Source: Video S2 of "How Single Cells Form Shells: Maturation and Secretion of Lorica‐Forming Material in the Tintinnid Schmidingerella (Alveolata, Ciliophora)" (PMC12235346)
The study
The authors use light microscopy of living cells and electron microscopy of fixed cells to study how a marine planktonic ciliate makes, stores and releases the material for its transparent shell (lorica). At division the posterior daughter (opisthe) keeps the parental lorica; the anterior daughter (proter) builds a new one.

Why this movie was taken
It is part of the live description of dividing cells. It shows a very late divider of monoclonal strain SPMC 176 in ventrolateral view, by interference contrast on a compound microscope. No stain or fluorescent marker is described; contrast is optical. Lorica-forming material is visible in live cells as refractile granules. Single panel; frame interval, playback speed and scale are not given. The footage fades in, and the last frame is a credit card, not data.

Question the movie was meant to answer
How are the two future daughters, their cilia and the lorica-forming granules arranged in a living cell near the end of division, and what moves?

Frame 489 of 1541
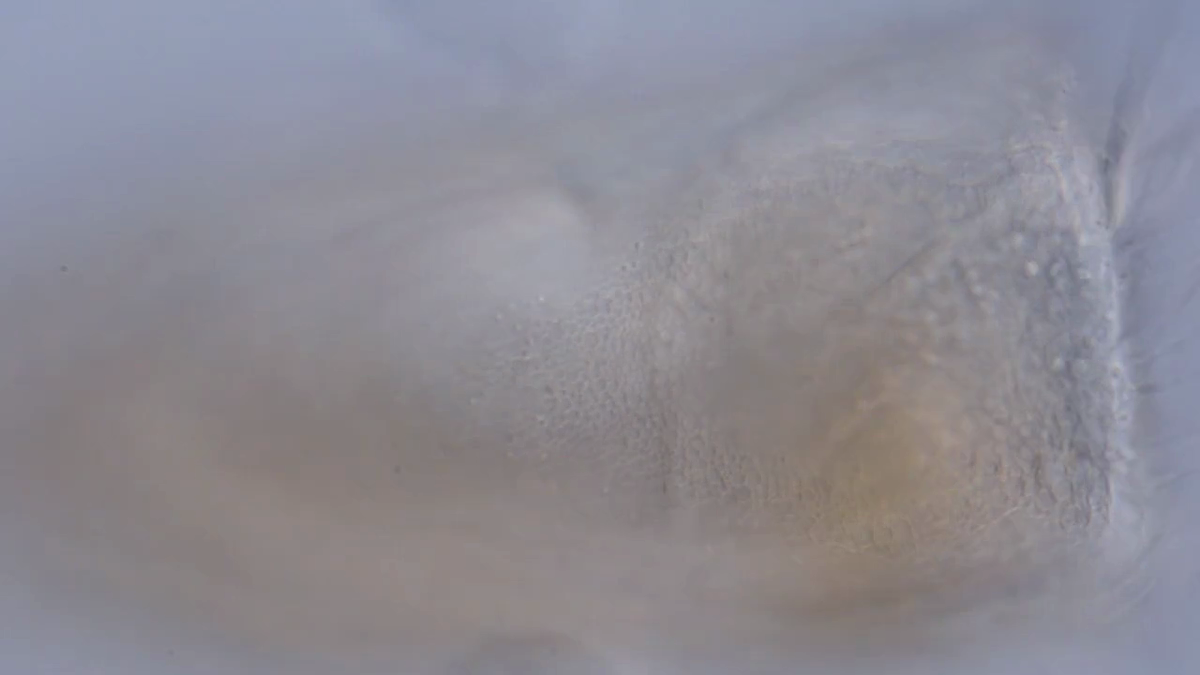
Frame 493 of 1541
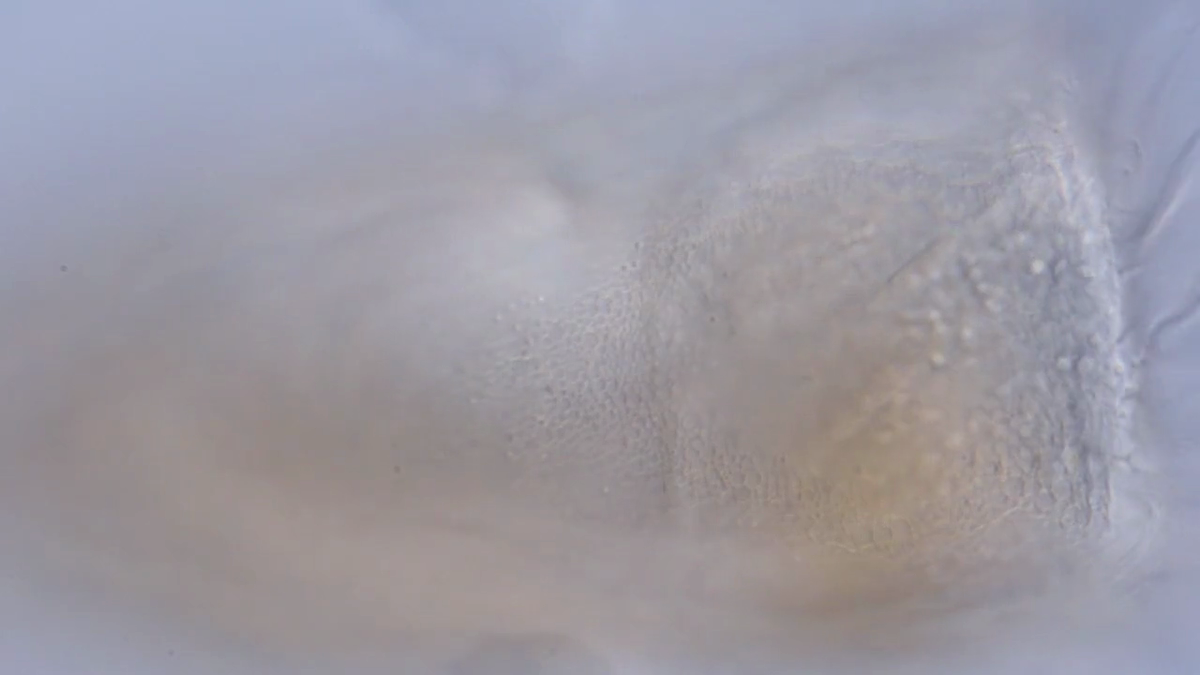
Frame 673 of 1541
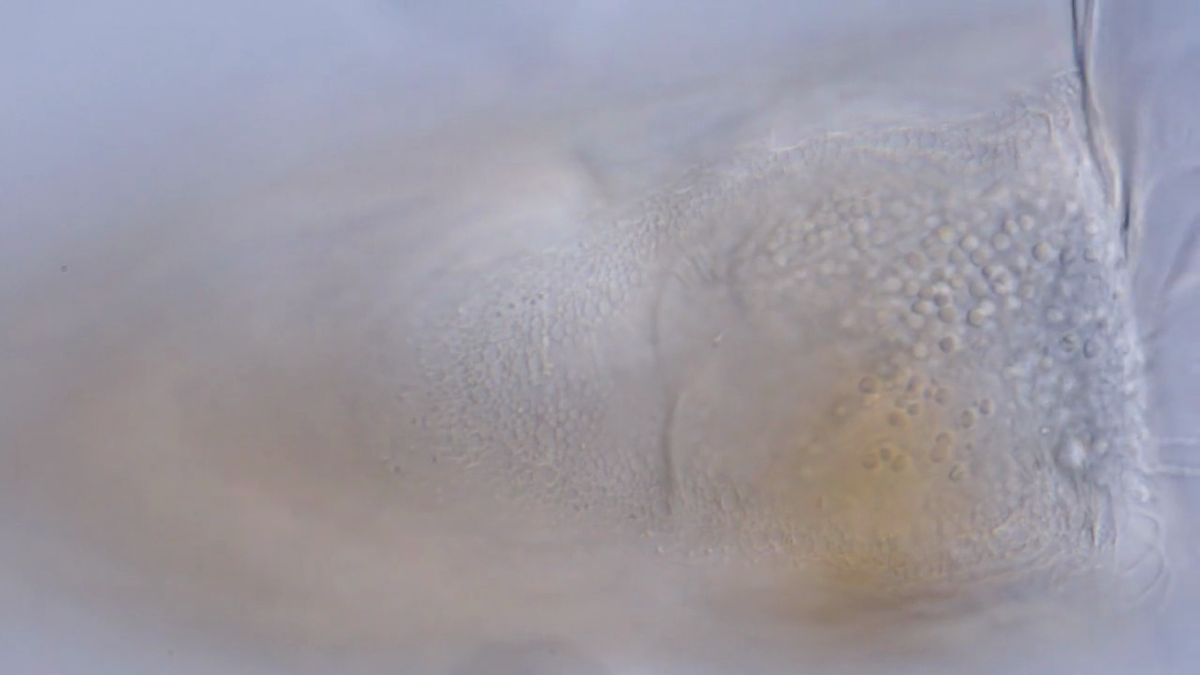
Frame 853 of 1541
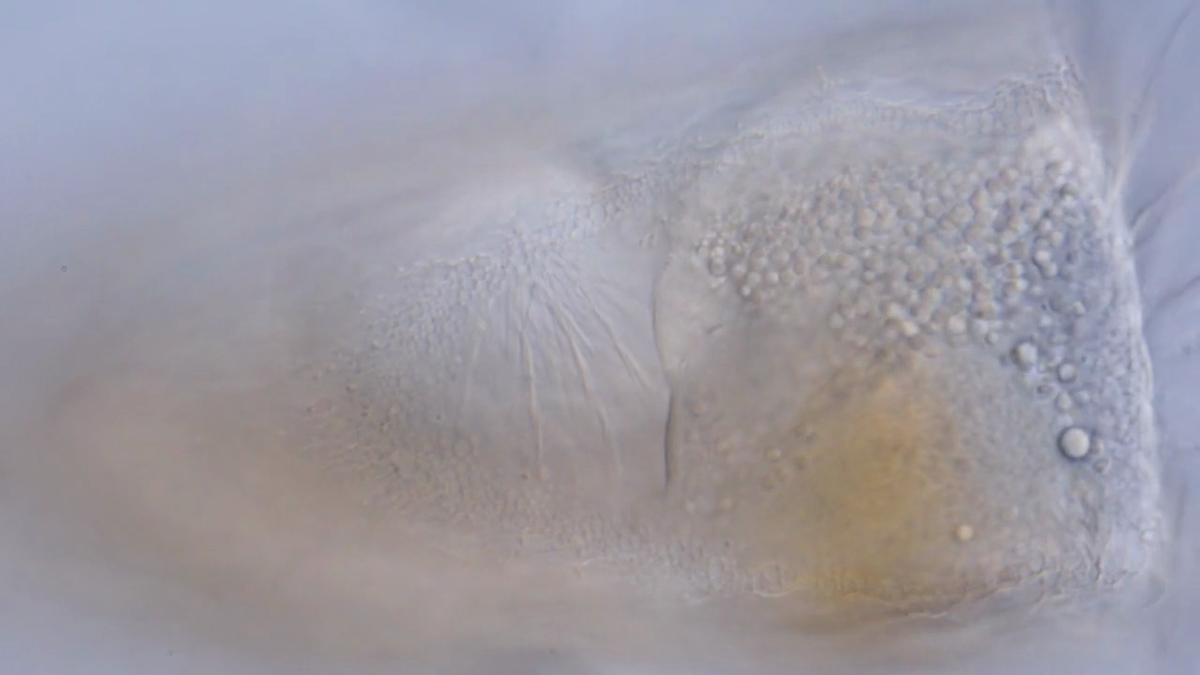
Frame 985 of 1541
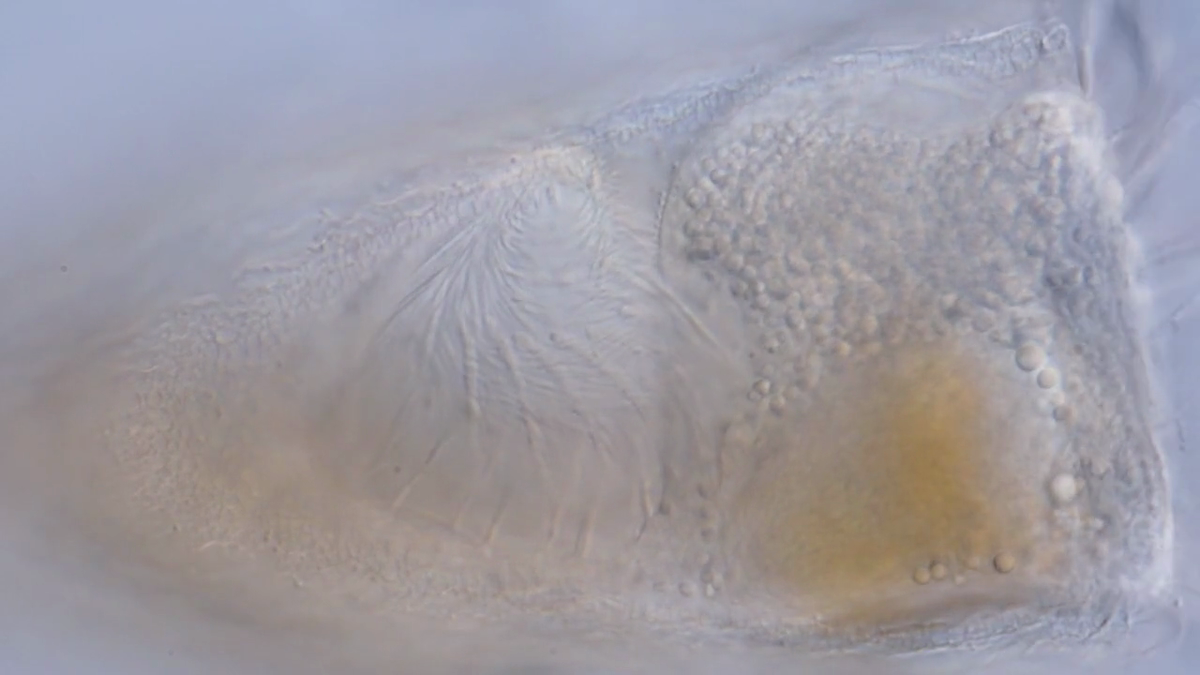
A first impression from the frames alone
The proter rocks with a stretch gradient, as if held at its rear. Seen: granules, globules and pigmented mass move together along the fixed shell and return, and the end near the opening moves about twice as far as the end near the furrow. Inference: one end is restrained while beating membranelles pull the other, or the cell contracts rhythmically. Repeated strain on the last cytoplasmic link could be a mechanical, traction-like step in tintinnid fission; this movie does not show the link breaking.

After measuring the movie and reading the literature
Dividing tintinnid's front daughter jerks, least at its rear
In one dividing tintinnid, the front daughter twitches irregularly inside a still shell, and the part near its mouth moves about one and a half to two times as far as the part near its sister cell; what drives or holds it was not shown.

Two tests the interpretation needs could not be run: stopping the membranelles, and watching the strand under load. Two that could be run came out against it: no coupling to membranelle activity was found, and the gradient did not repeat in another movie.

What is seen is nevertheless solid for this one cell. The proter, the front daughter, jerks irregularly inside a shell that stays nearly still. Its rear, near the furrow, moves less than its front. With reference patches kept separate and only moving patches counted, rear gain was below front gain in 11 of 12 windows; the twelfth could not be tracked, and in the last the difference almost vanished. In the four clean windows of the claimed range the rear moved about 0.5-0.7 as far as the front, somewhat less contrast than the first reader's factor of two. Front travel was 8-17 pixels, giving a strain of roughly 1-2.5 %. The tracker returned a flat profile for uniform synthetic motion and recovered a graded one. Window 502-556 is not a clean gradient, and static shell mesh exaggerates the contrast at 586-634. The rear also moves obliquely, so the field combines stretch with shear or tilt.

The favoured reading, an inference, is a soft body jerked about while its rear is held by the dorsal strand. The paper describes that strand and the greater activity of the proter's membranelles. In Video S4, specimen 2, the proter moves on a visible strand while opisthe and shell hardly move, but no gradient inside that proter is clear. In Video S3 the order is reversed: the membranelle end moved about half as far as the far lobe, in a cell whose tether is out of view. Lobe wobble and squeezing, or active contraction, therefore remain serious rivals. Front and rear peaked together at this sampling, which does not separate them. With every third frame decoded and frame rate unknown, the membranelle result is a weak negative.

The traction idea is already in the source paper: back-and-forth movements 'seemingly aiding the separation'. A review describes cilia-driven rotokinesis in Tetrahymena. Figures 7, 8 and 11 show the strand, the freed proter and strand resorption, but no displacement measurement. What is left as new is a small internal displacement gradient in one confined cell. No growth toward separation was established, and no breakage is shown here. Full-rate, fixed-focus recording with the strand in view, before and after ciliary arrest, would decide.

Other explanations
1. Tilt, shear or squeezing of the lobe by lorica and slide (about 0.25 as main cause). For: oblique rear motion, shear terms, focus shifts, far lobe moving most in S3. Against: rigid in-plane rotation cannot make the repeated axial stretch term (ux 0.35-0.81 per 400 px in 10 of 11 fitted windows; 0.24 in 1320-1370).
2. Active contraction of the proter (about 0.25). For: narrowing with lengthening in some windows (vy -0.40, -0.46, -0.58, -0.74) and no membranelle coupling. Against: vy about 0 in 154-190, 586-634, 1000-1060 and 1320-1370; step asymmetry changes sign; no period. Contraction is not excluded.
3. Artefact as the whole cause (about 0.05). Static wall mesh exaggerates the gradient in shallow focus (502-634), but moving rear granules in deeper windows still give 0.5-0.7.
4. Camera or stage drift: excluded by the still shell and opisthe.

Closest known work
- PMC12235346, the source (opened): nearest. It already states that back-and-forth movement seems to aid separation. Left as new: only the measured displacement gradient inside one confined proter.
- PMC6881465, review (passages opened): Tetrahymena rotokinesis, where opposing rotation from ciliary beating may cleave the last bridge (citing Brown et al. 1999); flagellar forces in Giardia. Same: ciliary or flagellar force on the link. Differs: rotation/flagella, no lorica. The primary rotokinesis papers were not opened.
- PMC9730121, review (passages opened): traction-driven cytofission by crawling cells.
- PMC11853588 (passages opened): very late Schmidingerella dividers joined only by a dorsal bond; the passages read describe fixed, stained cells.

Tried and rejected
- Periodic rocking: no stable autocorrelation peak.
- Membranelle coupling: -0.21 at lag 0 is what the cell edge entering the box would give. With boxes outside the cell, a few values exceed their shift null (position vs right-box mean 0.25 at lag -2; position vs top-box mean -0.16 at lag 0), but without a consistent lag, and the background control box does the same (0.19-0.20); a check.
- Front leading rear (a pull from the front): all measurable windows peak at lag 0, so no lead at this sampling.
- Growth before separation: larger steps after frame 1200 come with focus change; template-tracked amplitude at 1320-1370 is not above 910-970.
- Step asymmetry: pooled skew -0.55 includes the failed 76-142 window; sign varies.
- First estimate of 1.5-3 % strain was too high because it included noise; revised to about 1-2.5 %.
- A check crashed and a check returned nothing.

